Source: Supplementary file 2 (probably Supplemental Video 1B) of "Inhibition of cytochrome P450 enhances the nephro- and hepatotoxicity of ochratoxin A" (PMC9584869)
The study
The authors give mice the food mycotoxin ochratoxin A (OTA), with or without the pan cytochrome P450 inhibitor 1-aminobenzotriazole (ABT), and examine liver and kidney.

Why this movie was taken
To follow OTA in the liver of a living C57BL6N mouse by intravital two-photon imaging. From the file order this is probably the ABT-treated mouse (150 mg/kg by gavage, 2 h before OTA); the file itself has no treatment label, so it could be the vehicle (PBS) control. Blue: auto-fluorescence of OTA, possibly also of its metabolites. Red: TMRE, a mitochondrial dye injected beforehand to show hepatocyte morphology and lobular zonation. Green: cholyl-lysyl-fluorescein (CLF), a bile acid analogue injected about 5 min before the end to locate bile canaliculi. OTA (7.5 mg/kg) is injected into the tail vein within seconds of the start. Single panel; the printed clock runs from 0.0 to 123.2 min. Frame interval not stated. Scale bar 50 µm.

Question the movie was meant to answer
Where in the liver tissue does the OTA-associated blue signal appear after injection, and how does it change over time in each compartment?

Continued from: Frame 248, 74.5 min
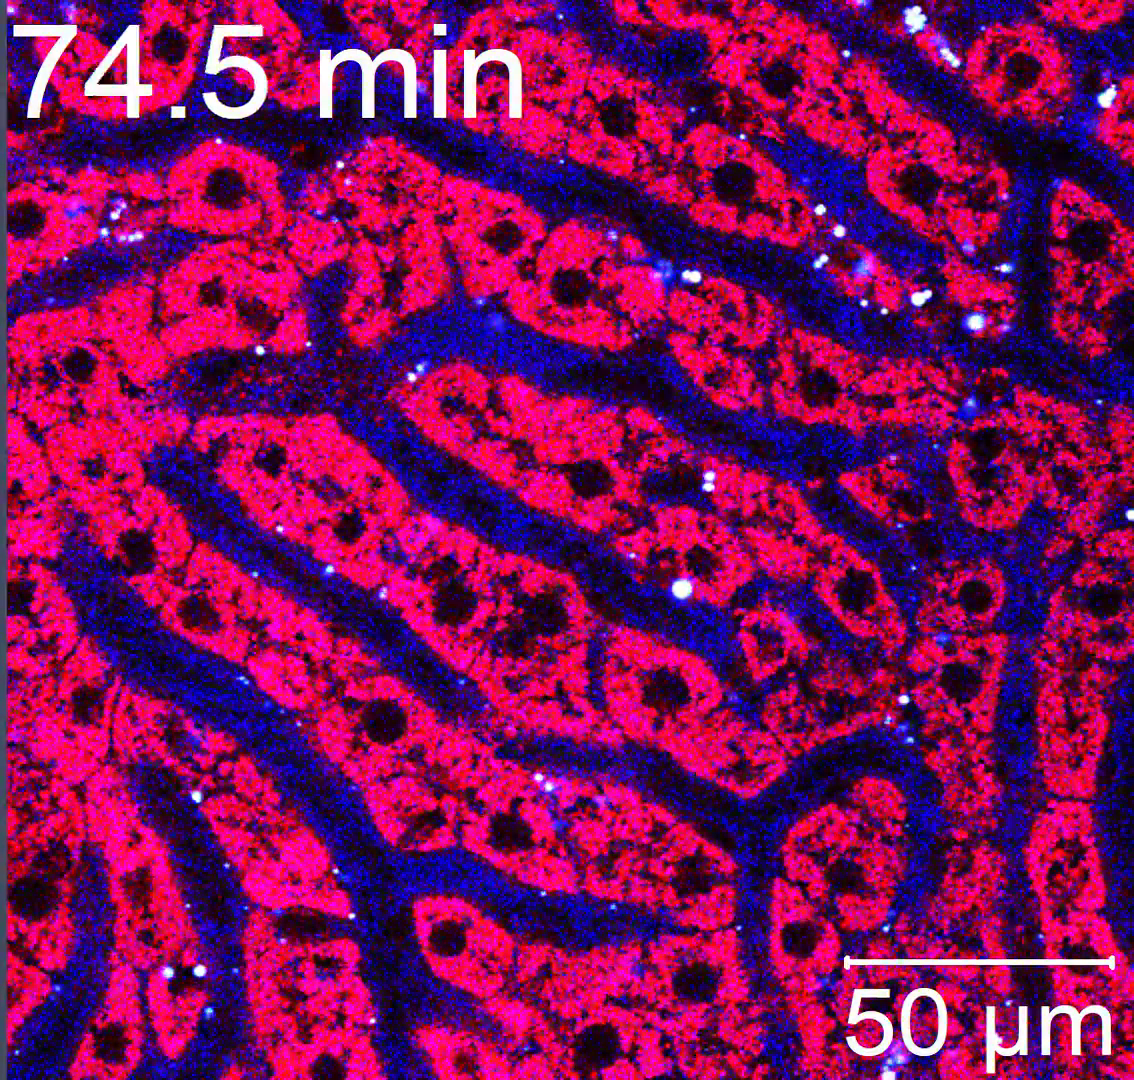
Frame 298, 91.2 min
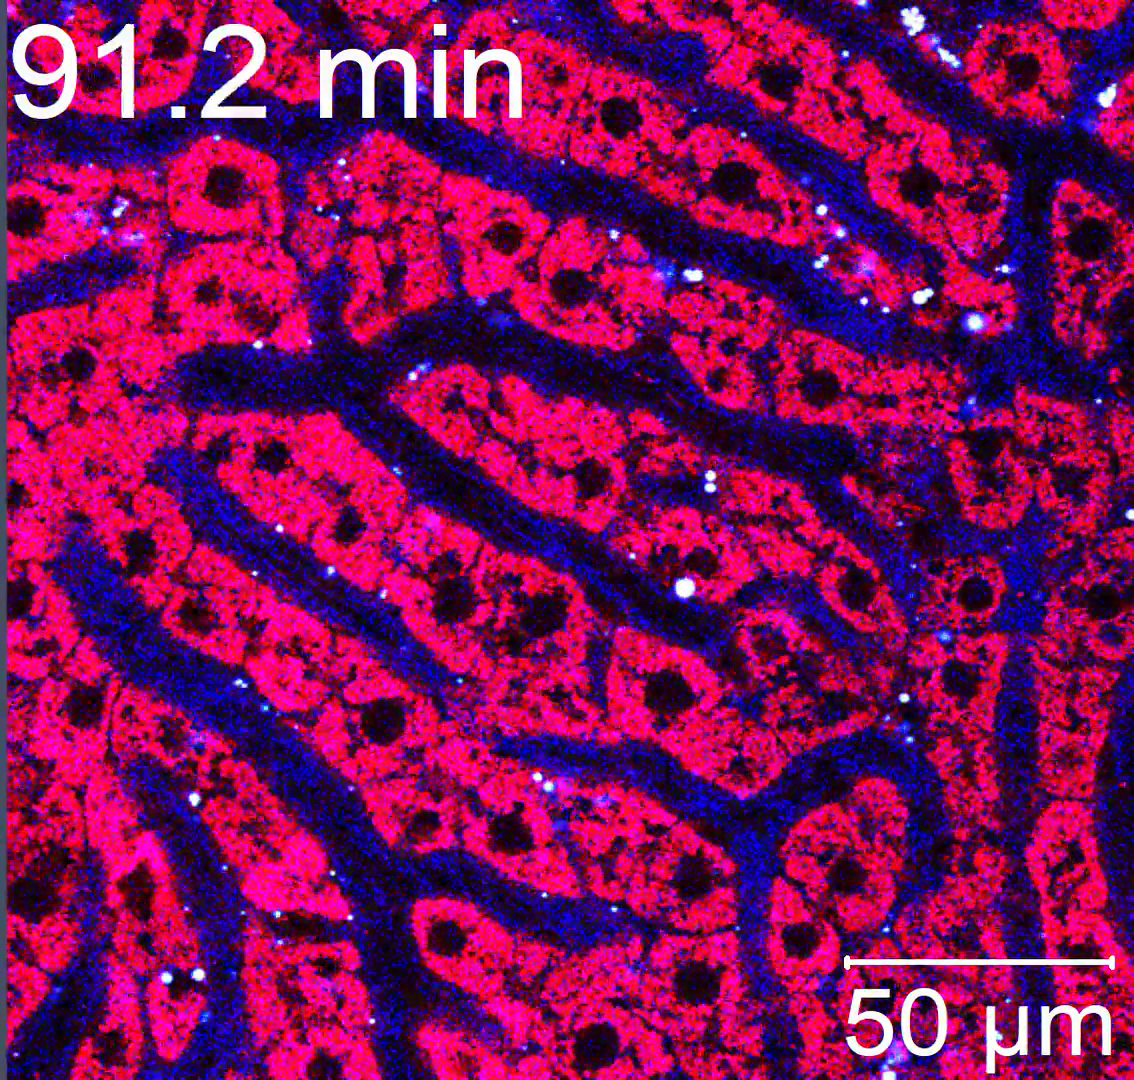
The sinusoidal junction clears its slow cells and regains its red-cell stream, while OTA stays mainly in the plasma at a lower level than before. At 77.2 min, grainy TMRE-positive material still occupies the limb nearer the TMRE-bright plates, and the lower branch has become evenly OTA-filled as the upper one darkens. By 80.2 min the limb is free and OTA-filled, and TMRE-positive bodies lie farther along both branches. By 82.9 min dark streams run through all three lumens, and they persist to 91.2 min.

Because the neighbouring nuclei barely move, this favours leukocytes that temporarily held back red cells, rather than focal drift or OTA clearance, at this junction. The bodies end farther from the bright plates, fitting transport with the flow, but a leukocyte can also crawl against it. Returning red cells darken these lumens, yet they do not explain everything: across the whole network, including plasma-rich stretches, OTA signal now averages about a quarter below its early plateau. Plasma OTA is therefore probably declining slowly.

Hepatocyte cytoplasm is now close to its native level in the OTA channel, so the small early gain has largely gone. The seams between cells stay unfilled, and strong TMRE argues against widespread depolarisation about 90 minutes after dosing.

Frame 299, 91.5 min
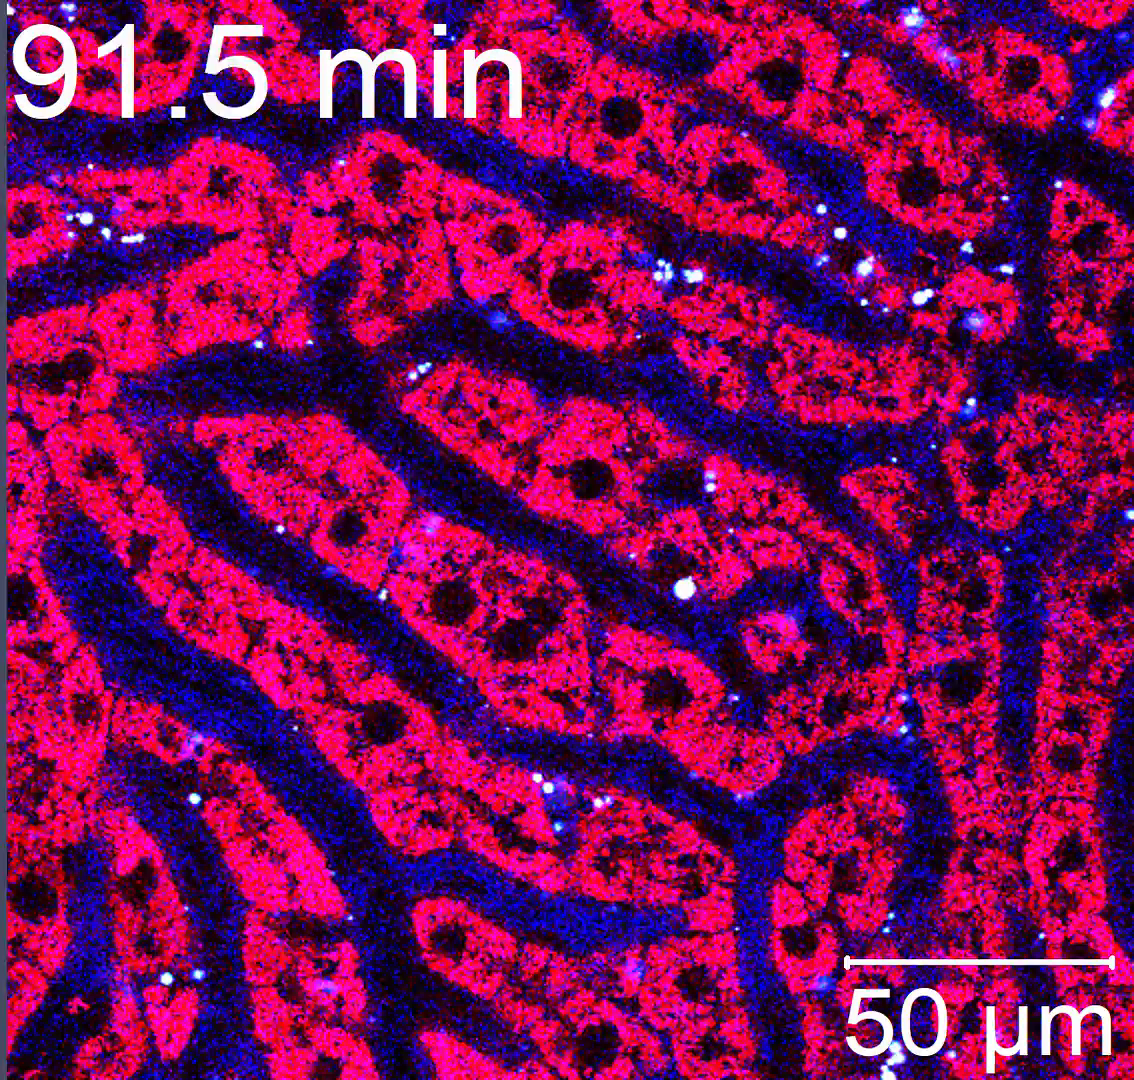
OTA has not visibly changed compartment in these 0.3 min; the liver has shifted in depth under the objective, probably with breathing or drift. Across the field, several hepatocyte nuclei shrink or disappear while sinusoids lengthen and widen, too fast and too widely for dilation. Two sinusoid segments that looked like separate blind ends at 91.2 min now join into one OTA-containing channel toward the TMRE-dimmer plates, showing that they belong to one vessel whose link lay outside the earlier section.

The TMRE-bright hepatocytes look slightly less OTA-tinted and more speckled with dark gaps, but this arrives with the shift, so it cannot be read as OTA export or mitochondrial loss. The gaps are probably lipid droplets or other organelles that exclude TMRE, plus noise. The junction that cleared earlier keeps its dark red-cell stream, while a lower branch looks more evenly OTA-filled, probably from a cut nearer its wall. Recognisable seams between hepatocytes still show no OTA concentration.

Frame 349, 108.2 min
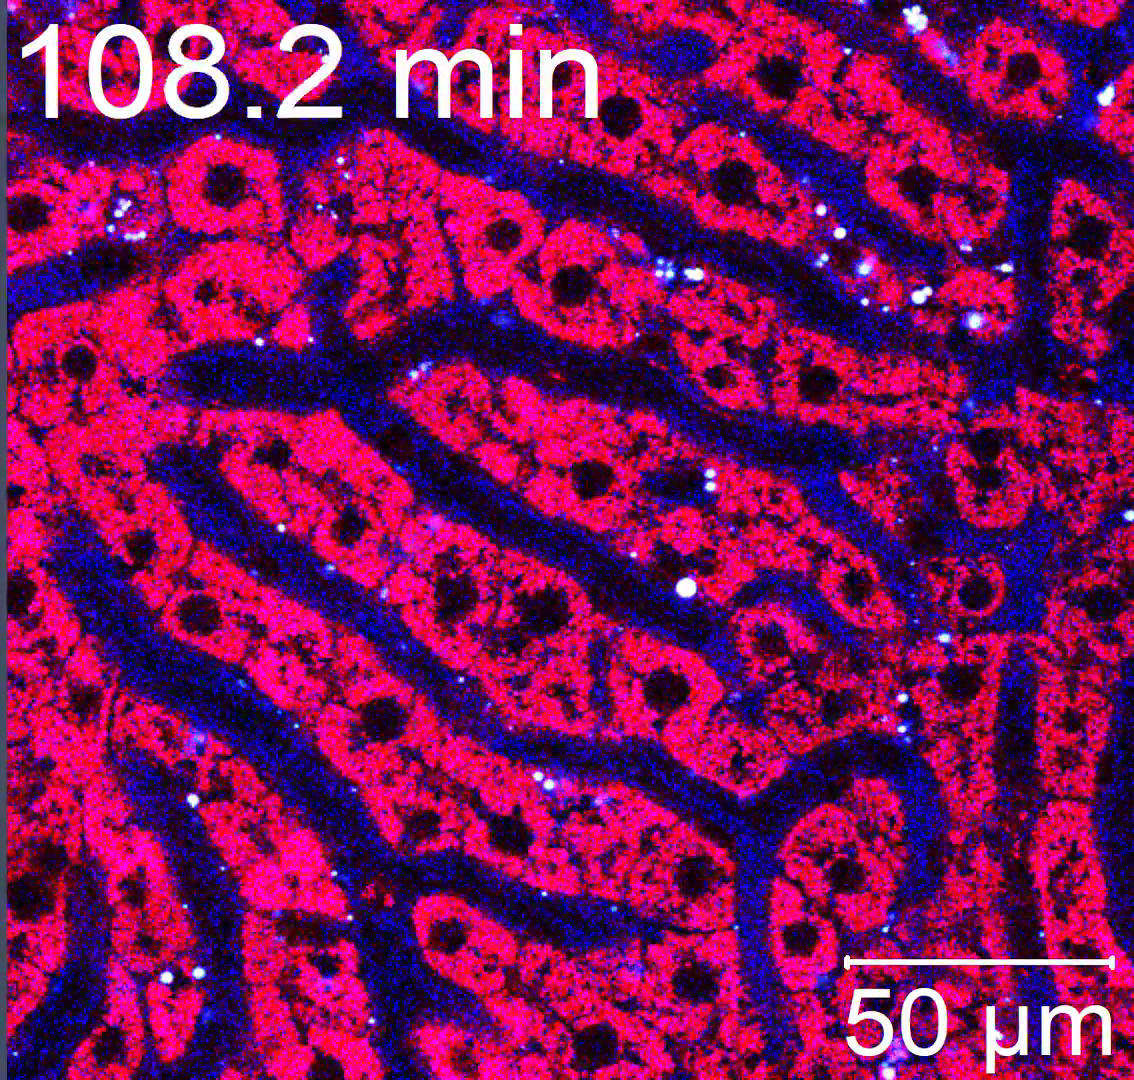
OTA in the plasma has fallen clearly by 108.2 min, and the hepatocytes no longer hold a detectable excess. Across the sinusoids the signal averages about a third below its early plateau, and the plasma-rich lumens have dimmed as well, so red cells and depth alone are unlikely to explain it. Native puncta and TMRE have not faded in parallel, which argues against lost sensitivity. Slow distribution to other organs and excretion are probable causes; the loss is still gradual, as expected for an albumin-bound toxin. The tissue moves back and forth in depth: one hepatocyte nucleus in the TMRE-bright plates is prominent at 99.9 min, fades by 102.5–105.5 min and returns at 108.2 min. The OTA tint of those cells stays near native through these shifts.

Small TMRE-positive bodies lie intermittently at the mouth of one sinusoidal branch between 99.9 and 108.2 min, and others appear in neighbouring sinusoids. They may be leukocytes or platelets pausing there, or a Kupffer cell. The branch is often more evenly OTA-filled at 99.9–105.5 min, then regains a darker stream, suggesting partial, temporary exclusion of red cells, with depth possibly contributing.

Recognisable seams remain dark or no brighter than plasma, so OTA is not visibly concentrated in bile. TMRE stays strong, arguing against widespread mitochondrial depolarisation.

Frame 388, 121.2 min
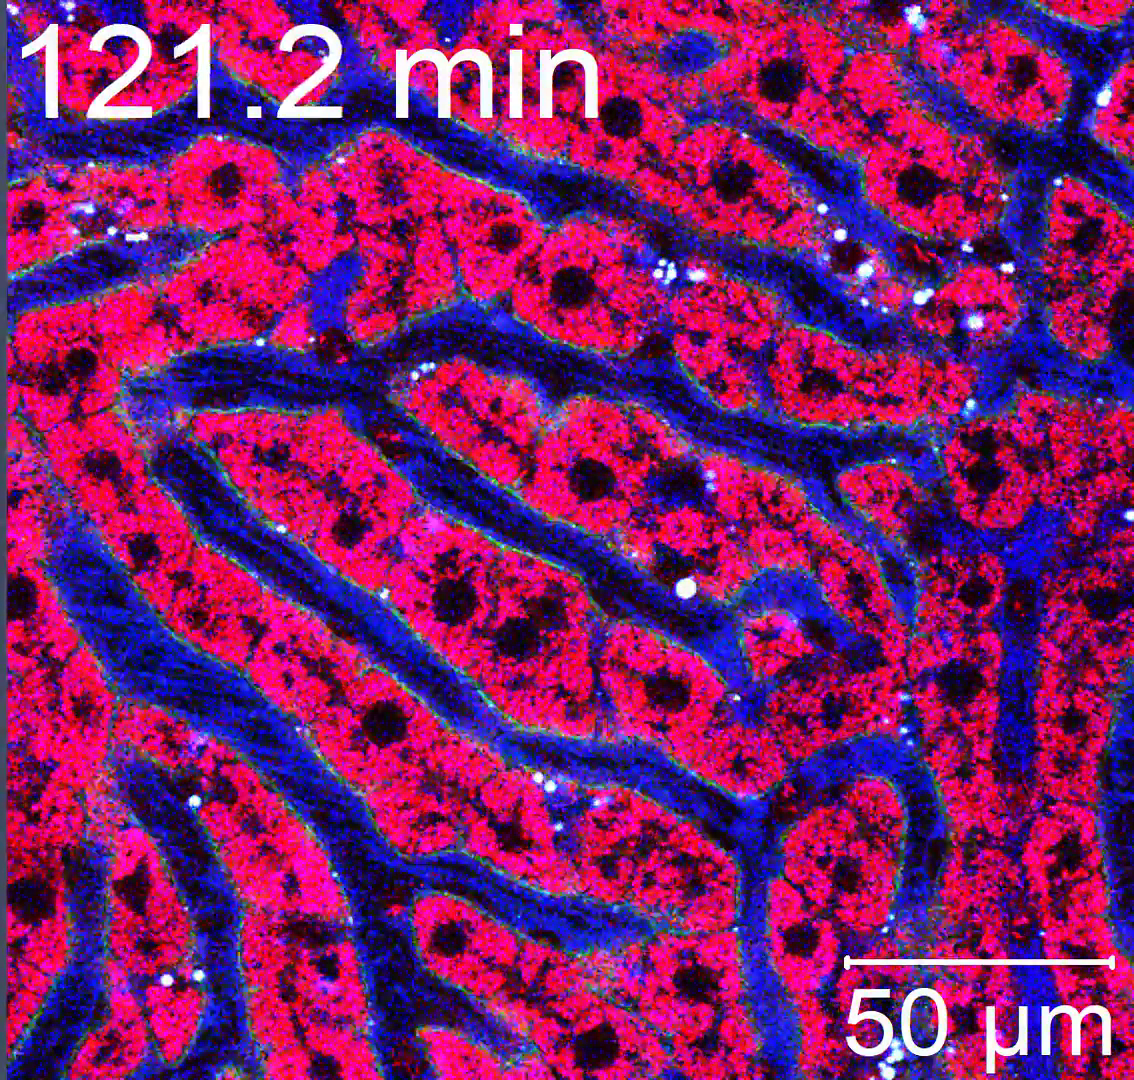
CLF has reached the sinusoids and is outlining the blood-facing side of the hepatocytes, an early step before visible secretion into bile. No CLF is visible through 120.9 min, and plasma OTA is broadly steady at its reduced level. Meanwhile more grainy TMRE-positive bodies sit in the sinusoids than at any earlier time, several at branch points; they are probably leukocytes lingering there, though plane drift adds some apparent ones. At 121.2 min thin CLF rims follow the sinusoid walls. They probably mark the space of Disse and hepatocyte microvilli; in earlier intravital work CLF likewise passed through the sinusoid and the endothelium or Disse space first (PMC5316407). At one sinusoidal bend a broader hazy CLF patch is probably this layer cut obliquely. The canaliculi are not clearly CLF-filled.

OTA-channel signal in the plasma climbs back to its early-plateau level at the same moment, and some sinusoids may already brighten at 120.9 min, ahead of CLF. Hepatocyte nuclei, cytoplasm and TMRE do not brighten in proportion, so a change in detector sensitivity is unlikely. CLF spill-over may add some signal. More probably the CLF injection flushed residual OTA from the catheter into the blood, though no record of that is given. TMRE remains strong, so uptake of CLF begins beside hepatocytes whose mitochondria are still polarised.

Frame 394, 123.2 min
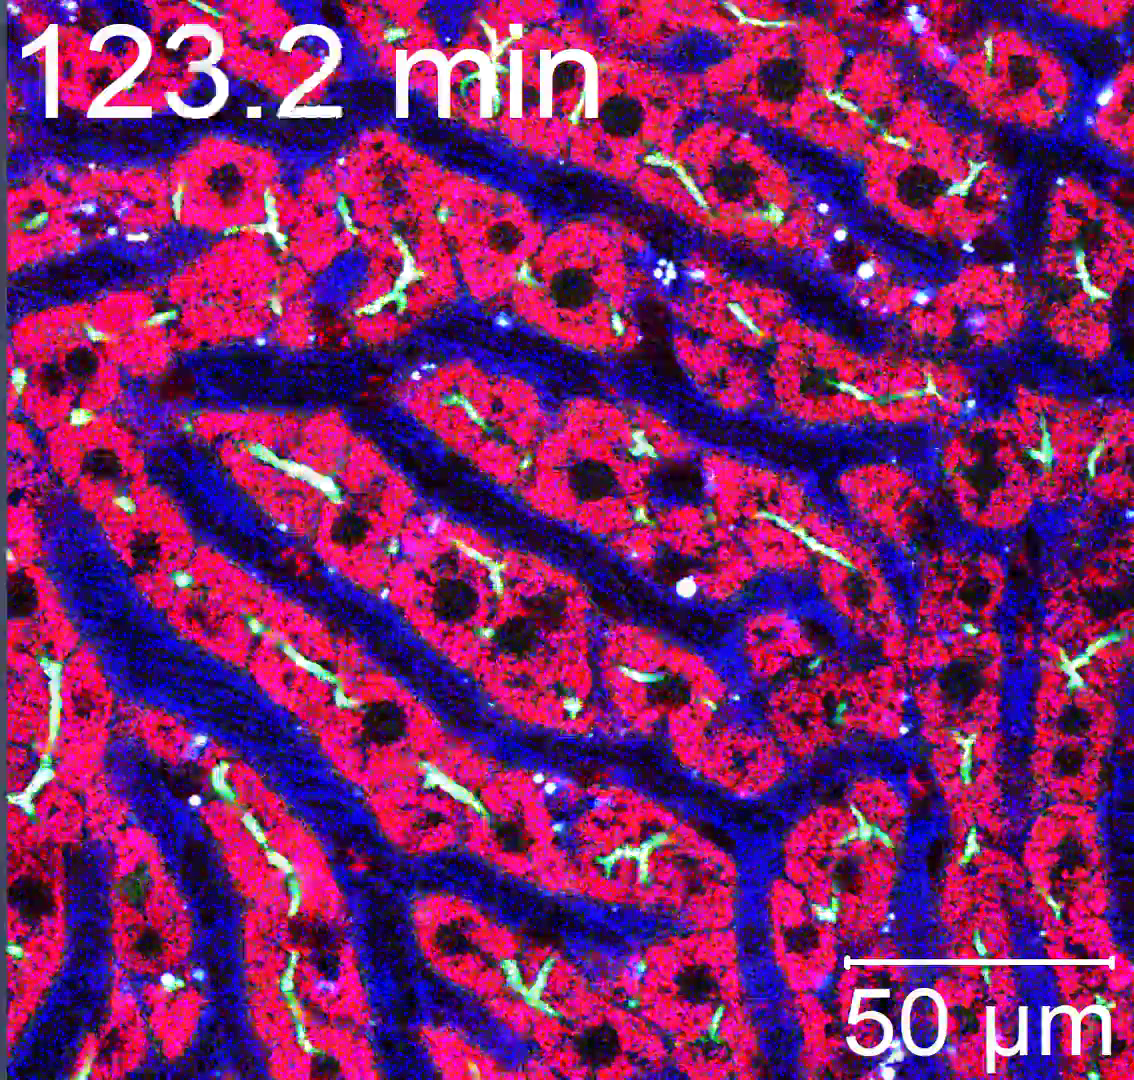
The hepatocytes move CLF from blood into bile within about two minutes. Canaliculi first show faintly at 121.5 min, only some 20 seconds after the sinusoidal rims, are distinct by 121.9 min and brighten to 123.2 min, while the rims along the sinusoids fade and plasma CLF drops partway to baseline. The same nuclei stay in view, so this is transport rather than a focal shift. From other work, OATP-type carriers probably take CLF in and MRP2 pumps it out. A faint, even CLF haze spreads through the cytoplasm and nuclei by 121.9 min and then levels off, far below the canaliculi, so the cells pass CLF on as it enters. Canaliculi fill in both TMRE-bright and dimmer plates.

OTA behaves differently: its plasma signal stays raised after the CLF rims fade, and plasma holds too little CLF for spill-over to explain most of it. The canalicular sites showed no OTA concentration just before CLF filled them. Their whitish signal now is probably CLF spill-over, since the TMRE channel brightens at the same sites in step with CLF and mitochondrial dye would hardly enter bile so suddenly; OTA cannot be excluded. A thin OTA-positive gap opening from a sinusoid stays CLF-free, supporting a side recess. Retained TMRE and working secretion suggest functional hepatocytes two hours after OTA.

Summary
Liver plates stand between blood and bile: hepatocytes take solutes from sinusoids and can secrete them into canaliculi. OTA entered the sinusoids at about 0.4 min, first beside the TMRE-bright, probably periportal plates, filled nearly the whole network by 0.5 min, peaked at about 0.6 min and settled to a plateau. It remained mainly in plasma, probably held by albumin, but declined slowly to about a third below the plateau by 108 min. Hepatocyte cytoplasm rose by only about a tenth above its native level by 15–25 min and returned near native by about 90 min. Leukocyte-like cells moved slowly in the sinusoids: one crawled back and forth at 5–6 µm/min (57.9–64.5 min), and others occupied a junction at 68.9–80.2 min while red-cell streams shifted around them.

CLF outlined the sinusoidal walls at 121.2 min, then faded there as canaliculi filled distinctly from 121.9 to 123.2 min. The hepatocytes could therefore still move an organic anion from blood to bile. Retained TMRE argues against widespread mitochondrial depolarisation over these two hours; its zonal difference narrowed, mainly because the dimmer plates gained dye.

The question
Largely answered for blood and cytoplasm. OTA-associated signal appears first in sinusoidal plasma (0.4–0.5 min), plateaus to about 17 min, then falls gradually (about a tenth lower around 26–42 min, a quarter by 75–91 min, a third by 92–108 min). Red cells and depth add fluctuation, but plasma-rich lumens fall too. The jump at 121.2 min is confined mostly to plasma, so it is not a change in sensitivity; residual OTA flushed in with CLF is a likely but unproven cause.

Hepatocyte cytoplasm shows a small, slow, transient gain, probably OTA, although native NAD(P)H could contribute; nuclei stay dark. In other wild-type mice, hepatocyte uptake was undetectable at 5 mg/kg (PMC9525345) and very weak at 10 mg/kg (PMC8166722), which fits. Sites later filled by CLF show no OTA concentration beforehand, so biliary enrichment was not detected; the whitish canaliculi at 123.2 min are ambiguous. OTA cannot be separated from metabolites. The companion movie, probably the vehicle control, shows a similar plasma course and small cytoplasmic rise and fall, but one mouse in each cannot show an effect of ABT.

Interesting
First, a TMRE-positive cell crawls along a sinusoid and turns back (57.9–64.5 min), other slow cells seem to redirect red cells and leave plasma-rich branches (68.9–82.9 min), and such bodies become more frequent after about 108 min. In other livers NKT cells patrol in this way (PMC4438604). They could locally change how much OTA hepatocytes meet. Confidence is high in the crawling, moderate in the redistribution, and low in cell identity or any link to OTA; the companion movie shows no such late increase. Test: label leukocytes, platelets and red cells, and scan faster, with and without OTA.

Second, CLF crosses the hepatocytes within about two minutes while OTA lingers in plasma for two hours. Albumin binding is a strong candidate: lowering albumin increased OTA uptake into hepatocytes in other mice (PMC9525345). Poorer carrier affinity or rapid efflux could also contribute, and albumin can also enhance OTA fluorescence. Test: image OTA after displacing it from albumin or blocking OATPs, and measure free OTA in plasma and total OTA in liver.

Third, CLF-filled canaliculi carry some OTA-channel signal at 123.2 min. OTA or metabolites could be secreted into bile, but CLF spill-over is likelier, because the TMRE channel brightens there too. Confidence in OTA secretion is low. Test: CLF-only and OTA-only controls, spectral unmixing, and mass spectrometry of collected bile.

